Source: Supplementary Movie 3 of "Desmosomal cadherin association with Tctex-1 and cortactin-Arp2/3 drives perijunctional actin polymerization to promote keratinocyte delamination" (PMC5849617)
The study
The authors express full-length or truncated Dsg1 in cultured primary normal human epidermal keratinocytes (NHEKs) and test its effects on the actin cytoskeleton, on mechanical tension at cell-cell junctions and on how cells leave the basal layer.

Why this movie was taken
It is one of three laser-ablation movies (mCherry control, full-length Dsg1, Dsg1-909) used to assess tension at junctions. These undifferentiated cells express Dsg1-909, a mutant missing the C-terminal part of the cytoplasmic tail, the region studied for binding to the dynein light chain Tctex-1. They also express E-cadherin-YFP, the signal shown here in greyscale, which marks cell-cell borders. Cells were kept in 1.2 mM calcium for 24 h first. A two-photon laser was used to cut at a labelled border. Single panel; imaging at 1 frame per second, for 2 s before and 45 s after ablation. No clock or scale bar is visible in the frames supplied.

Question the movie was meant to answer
How do the E-cadherin-labelled borders behave before and after the laser cut in cells expressing Dsg1-909?

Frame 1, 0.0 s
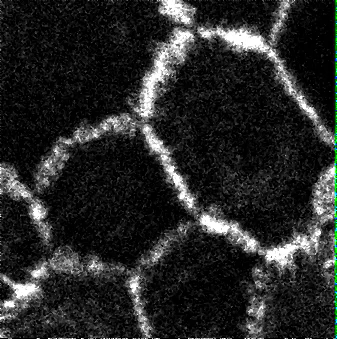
These keratinocytes form a continuous sheet, each cell gripping its neighbours through E-cadherin, whose extracellular domains bind across the border in calcium while its tail couples through catenins to cortical actomyosin. Myosin pulling on that actin loads the borders and the vertices where three cells meet. Desmosomes, which contain Dsg1, lie along the same borders and anchor keratin; here the cells carry Dsg1-909, which lacks the distal tail region studied for binding Tctex-1, and neither it nor actin is visible. The laser cut will test the load: if a border is under tension, severing it should let its end vertices spring apart, with an initial speed set by tension relative to viscous drag.

At this point the junctions are assembled and uncut, as expected after 24 h in high calcium: E-cadherin-YFP outlines closed polygonal cells and is low in their interiors. Some borders run straight and narrow between vertices, including the one shared by the two central cells, which fits a border held taut. Others are curved, broad and diffuse, probably because the membranes slope or interdigitate through the optical section, though slacker borders could look similar. Shape alone cannot give tension, so these vertex positions serve as the baseline for measuring recoil.

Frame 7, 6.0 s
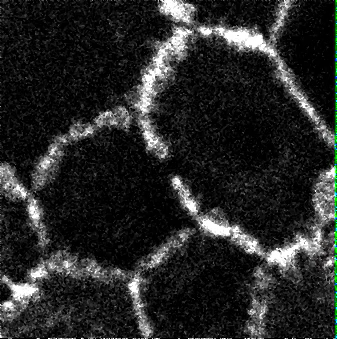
The laser has severed the border shared by the two central cells, and the network is relaxing modestly. The border is whole at 1 s and interrupted by 2 s. Its end vertices then creep apart over the next few seconds, the upper one more clearly than the lower, for a total separation of very roughly 5-10%. This supports some tension along the border before the cut, presumably carried by cortical actomyosin, with pull from neighbouring borders now unopposed: the left cell's upper border shifts outward with its vertex.

The gap itself hardly widens after it appears, and the upper stump bends while its tip stays nearly in place. The gap therefore partly reflects E-cadherin-YFP destroyed or bleached by the pulse, making vertex separation the better readout. The limited recoil fits low tension, but high drag or an incompletely cut cortex could also restrain it; judging the effect of Dsg1-909 needs the companion movies. The surrounding junctions stay joined.

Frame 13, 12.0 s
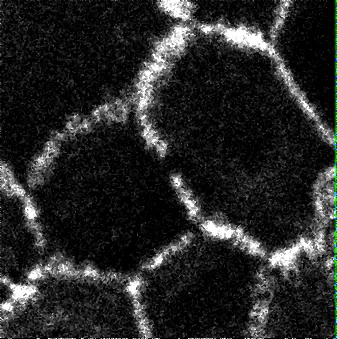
The cut network is still relaxing at almost its opening pace: the end vertices of the severed border part by about a further 6% of its original length, reaching roughly 12%, at about 1.2% per second against 1.5% just after the cut. The left cell is enlarging in this plane, its outline having grown from about 110% to 120% of its pre-cut area, as its upper and outer borders move outward and its lower border moves the other way. The right cell's far border barely moves, which argues against stage drift and suggests that neighbouring cells are taking up the released load. Probably, still-contracting actomyosin around them pulls against a viscous cortex and cytoplasm, although swelling of the injured left cell could also push its borders out.

The gap in E-cadherin-YFP stays nearly the same width and does not refill, so neither stump clearly retracts along the border, and E-cadherin has not visibly moved back in from the sides. Six seconds is short for that: in another epithelial cell line, junctional E-cadherin recovered with a half-time near 40 s (PMC4728362). All the uncut borders remain continuous, so the disturbance reaches neighbours as displacement rather than loss of adhesion.

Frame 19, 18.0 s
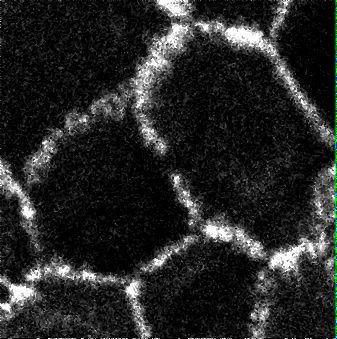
The network keeps relaxing with little loss of speed: the severed border's end vertices now stand about 19% of its original length farther apart than before the cut, still separating at about 1% per second. Its upper vertex contributes most of this, and there has been no switch from a fast recoil to a slow creep. The left cell enlarges with it, to nearly 130% of its pre-cut area, as its upper, outer and lower borders all move away from its centre. The right cell's far border holds nearly still and that cell grows by only a few percent.

This one-sided, all-round expansion gives more weight to the swelling suggested earlier: the laser may have injured the left cell's membrane, letting in water and ions. Alternatively, its cortex may have weakened, letting neighbours pull it outward; cell volume and actomyosin are not visible here. Either way, late vertex movement is a poor measure of the original junctional tension, and the first seconds matter most.

A small E-cadherin-YFP-rich spot appears at the lower end of the lower stump from about 16 s, while the signal joining that stump to the lower vertex thins. The central gap holds only a trace of signal, and the uncut borders still hold the cells together.

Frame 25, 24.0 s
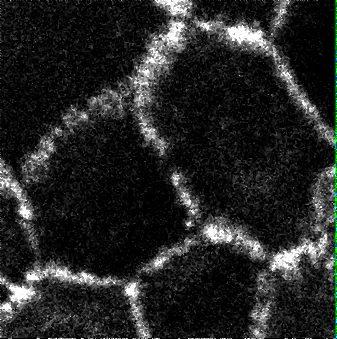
The lower stump is losing its E-cadherin-labelled connection to the lower vertex: the vertex goes on moving away while the stump and its bright tip stay put, so a dark space opens between them. Adhesion may be failing where the moving vertex pulls on a laser-weakened border, or the membrane joining them may be tilting out of the optical section.

The network has not reached balance. The end vertices separate by about another 6% of the original border length, to roughly 25%, at about 1% per second. The left cell also still expands, to about 134% of its pre-cut area, with its upper border moving outward by about 1.5% of the field width, its outer border by somewhat less and its lower border by less than 1%. The right cell's far border stays in place. Recoil along the severed border and expansion of the left cell thus proceed together, so their timing does not separate swelling or a softened cortex from ongoing recoil; a volume or actomyosin marker would be needed.

The central gap keeps nearly the same width and shows only a faint rise in E-cadherin-YFP. More than 20 s after the cut no repair is evident, and the uncut adhesions still hold the cells together.

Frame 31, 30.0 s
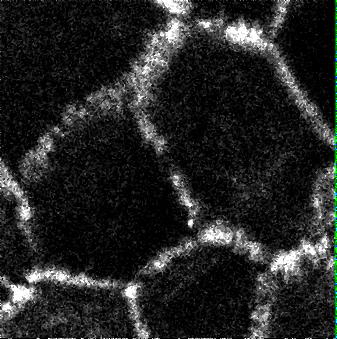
The relaxation is slowing unevenly rather than stopping. The left cell's outer border has come to rest and its upper border has slowed, but its lower border and the lower end vertex keep moving away at about the same speed as before. The end vertices part by about 4% more of the original border length, reaching roughly 28%, at about two-thirds of the preceding rate, and the left cell reaches nearly 140% of its pre-cut area. The right cell's far border stays put. Some sides of the left cell therefore now meet enough resistance to balance whatever expands it, swelling or a softened cortex, while the lower cell is still yielding. Neighbouring cortices, and probably the desmosome-anchored keratin network, could supply that resistance, but neither is labelled.

The upper stump and the bright tip of the lower one keep their place, and the break between that tip and the retreating lower vertex persists. In the central gap, E-cadherin-YFP is now rising weakly but steadily, to about a tenth of the pre-cut border signal, while the neighbouring cytoplasm does not brighten. Unbleached cadherin moving in from the sides would do this, as would membrane shifting into the optical section. Whether the membranes there still touch cannot be told from this marker.

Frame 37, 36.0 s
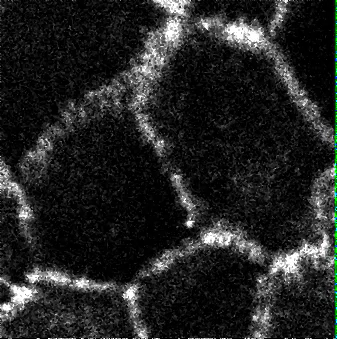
The cut network is still deforming slowly, now mainly on its lower side: the lower end vertex and the left cell's lower border keep moving downward by about 1% of the field width, slightly more than the outward creep left in its upper border. The end vertices stand about 32% of the original border length farther apart than before the cut, and the left cell has reached about 142% of its pre-cut area. The lower cell is beginning to lose area in this plane, which suggests that it is being pushed or is giving way under the expanding cell above it. Such late movement mixes any remaining recoil with the left cell's expansion, so the first seconds stay the informative reading of tension in these Dsg1-909 cells.

E-cadherin-YFP between the stumps continues its gradual rise, reaching roughly 15% of the pre-cut border signal and weakly spanning the gap, while both stumps dim. That pattern fits cadherin spreading in from the sides, although imaging bleaching and membrane tilting in the optical section could contribute. It is too weak to call junction repair, and a partly bleached rather than fully severed border remains possible. The break beside the lower vertex stays open. The uncut borders keep their continuity, so adhesion around the wound is holding.

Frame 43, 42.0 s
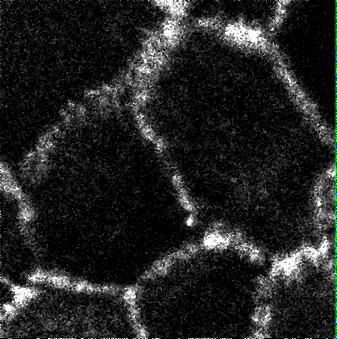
The left cell is still pressing downward: its lower border and the lower end vertex move by almost another 1% of the field width, with no slowing, while its upper border has nearly stopped. The end vertices therefore continue to part, to about 36% of the original border length, and the lower cell narrows in this plane to about 90% of its starting area. The left cell stands near 145% of its pre-cut area and shows no sign of shrinking back. Whatever expanded it, swelling or a softened cortex, now appears nearly balanced by its upper and outer surroundings, but not by the lower cell.

The dim stretch midway along the border carries slightly more E-cadherin-YFP again, near a fifth of its pre-cut level. This gradual gain suggests that some membrane or cadherin bridges the cut, but it is far from a rebuilt junction. The space between the bright-tipped stump and the lower border remains dark and slowly widens as that border retreats, making it the clearest break now. The bright tip holds its place; it could be cadherin-rich folded membrane or laser-damaged material. The uncut adhesions hold.

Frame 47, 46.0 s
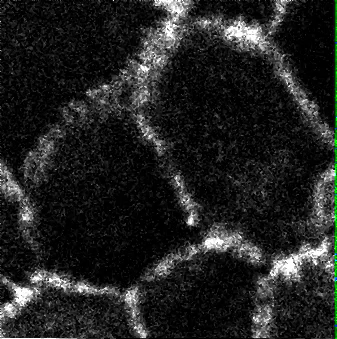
The movie ends before the network has fully settled: the left cell's upper and outer borders have stopped, but its lower border and the lower end vertex still edge downward at nearly their earlier pace. The left cell's area is close to a plateau, near 146% of its pre-cut value, and has not reversed.

The midway stretch of the cut holds its weak E-cadherin-YFP without a further clear gain, and the dark space beyond the bright-tipped stump remains open. About 44 s after the cut, these cells show a slight return of signal but no rebuilt junction, which probably needs longer for actin and cadherin to reassemble. The uncut borders stay continuous, so adhesion outlasted the injury.

Over the whole movie, the ends of this Dsg1-909 border separated by a little over a third of its length, at about 1.5% per second at first and about 0.5% per second at the end, without an abrupt recoil. The left cell expanded alongside. That supports some pre-existing tension, but swelling, drag and incomplete cutting remain uncertain. One border cannot show whether losing the Tctex-1-related tail region changes tension; that requires initial recoil speeds from many cuts, compared with mCherry and full-length Dsg1 cells.

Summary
Keratinocytes in this sheet adhere through E-cadherin, which links their borders to cortical actomyosin, so a border carrying tension holds its end vertices inward. At 0 s the border between the two central cells is intact, and it is cut between 1 and 2 s. The vertices then separate without an abrupt jump, at about 1.5% of the border's length per second at first, about 1% per second until 24 s and about 0.5% per second at the end. The total is roughly 6% by 6 s, 12% by 12 s, 25% by 24 s and 37% by 46 s, with blurred upper-vertex signal limiting precision.

The left cell enlarges in this plane to about 146% of its starting area, about three-quarters of it before 24 s, so not all of the separation is recoil. The right cell gains about 14%, and the lower cell loses about 10%, mostly after 30 s. The left cell's outer border stops near 24 s and its upper border nearly stops by about 40 s, but its lower border and the lower vertex are still moving at 46 s.

The lower stump, still joined near its vertex at 12 s, is visibly separated from it by about 24 s. Signal in the central gap climbs slowly from background to about a fifth of its pre-cut level. Uncut borders stay continuous, and no junction is rebuilt.

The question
The movie answers this partly. Before the cut (0 s), E-cadherin-YFP outlines a continuous, fairly straight border. Afterwards (12 s) the border is interrupted and its vertices have moved apart, and they continue to separate, ever more slowly, to the end (46 s). The central gap scarcely widens and later carries faint signal, so gap width is a poor readout. The behaviour supports some tension in this Dsg1-909 border, but left-cell expansion, drag and an incomplete cut confound its size. In the single companion movies, the mCherry border's ends part somewhat more by 12 s (about a fifth of its length) and those of the full-length Dsg1 border hardly move. That is the order expected if full-length Dsg1 shifts tension away from E-cadherin junctions, as described elsewhere (PMC9171019), and Dsg1-909 does so less. One border each cannot establish this; it needs initial recoil speeds from many cuts.

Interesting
1. The left cell expands all round, then its upper and outer sides stop while its lower side continues (0-46 s). Membrane injury may cause swelling, or a weakened cortex may yield to its neighbours. The expansion is clear in this plane, but the cause is uncertain. Volume imaging, a membrane-impermeant dye and osmotic changes could separate these.

2. A second break opens near the lower vertex between about 16 and 24 s and is wider by 36 s, leaving a bright-tipped segment. Adhesion may fail where the moving vertex pulls on a laser-weakened border, or membrane may leave focus. The lower vertex in the mCherry movie also draws away from its stump, so this need not be a Dsg1-909 effect. I am fairly confident that the signal separates, less so that the membranes do. Z-stacks with membrane and desmosome markers would test this.

3. E-cadherin-YFP returns weakly to the central gap (from about 14 s) while the stumps dim and the cytoplasm does not brighten. Cadherin may spread in from the sides, as its half-time near 40 s in another epithelial line allows (PMC4728362), or membrane may shift into focus. The mCherry gap also gains a little. Bleaching without cutting would test it.

4. Both end vertices flatten: the lower cell's pointed top becomes a smooth arch, and the notch at the upper vertex nearly straightens (0 versus 36-46 s). This fits loss of the inward pull from the cut border, although left-cell swelling could contribute. I am moderately confident. Force inference and cuts after myosin inhibition would test it.

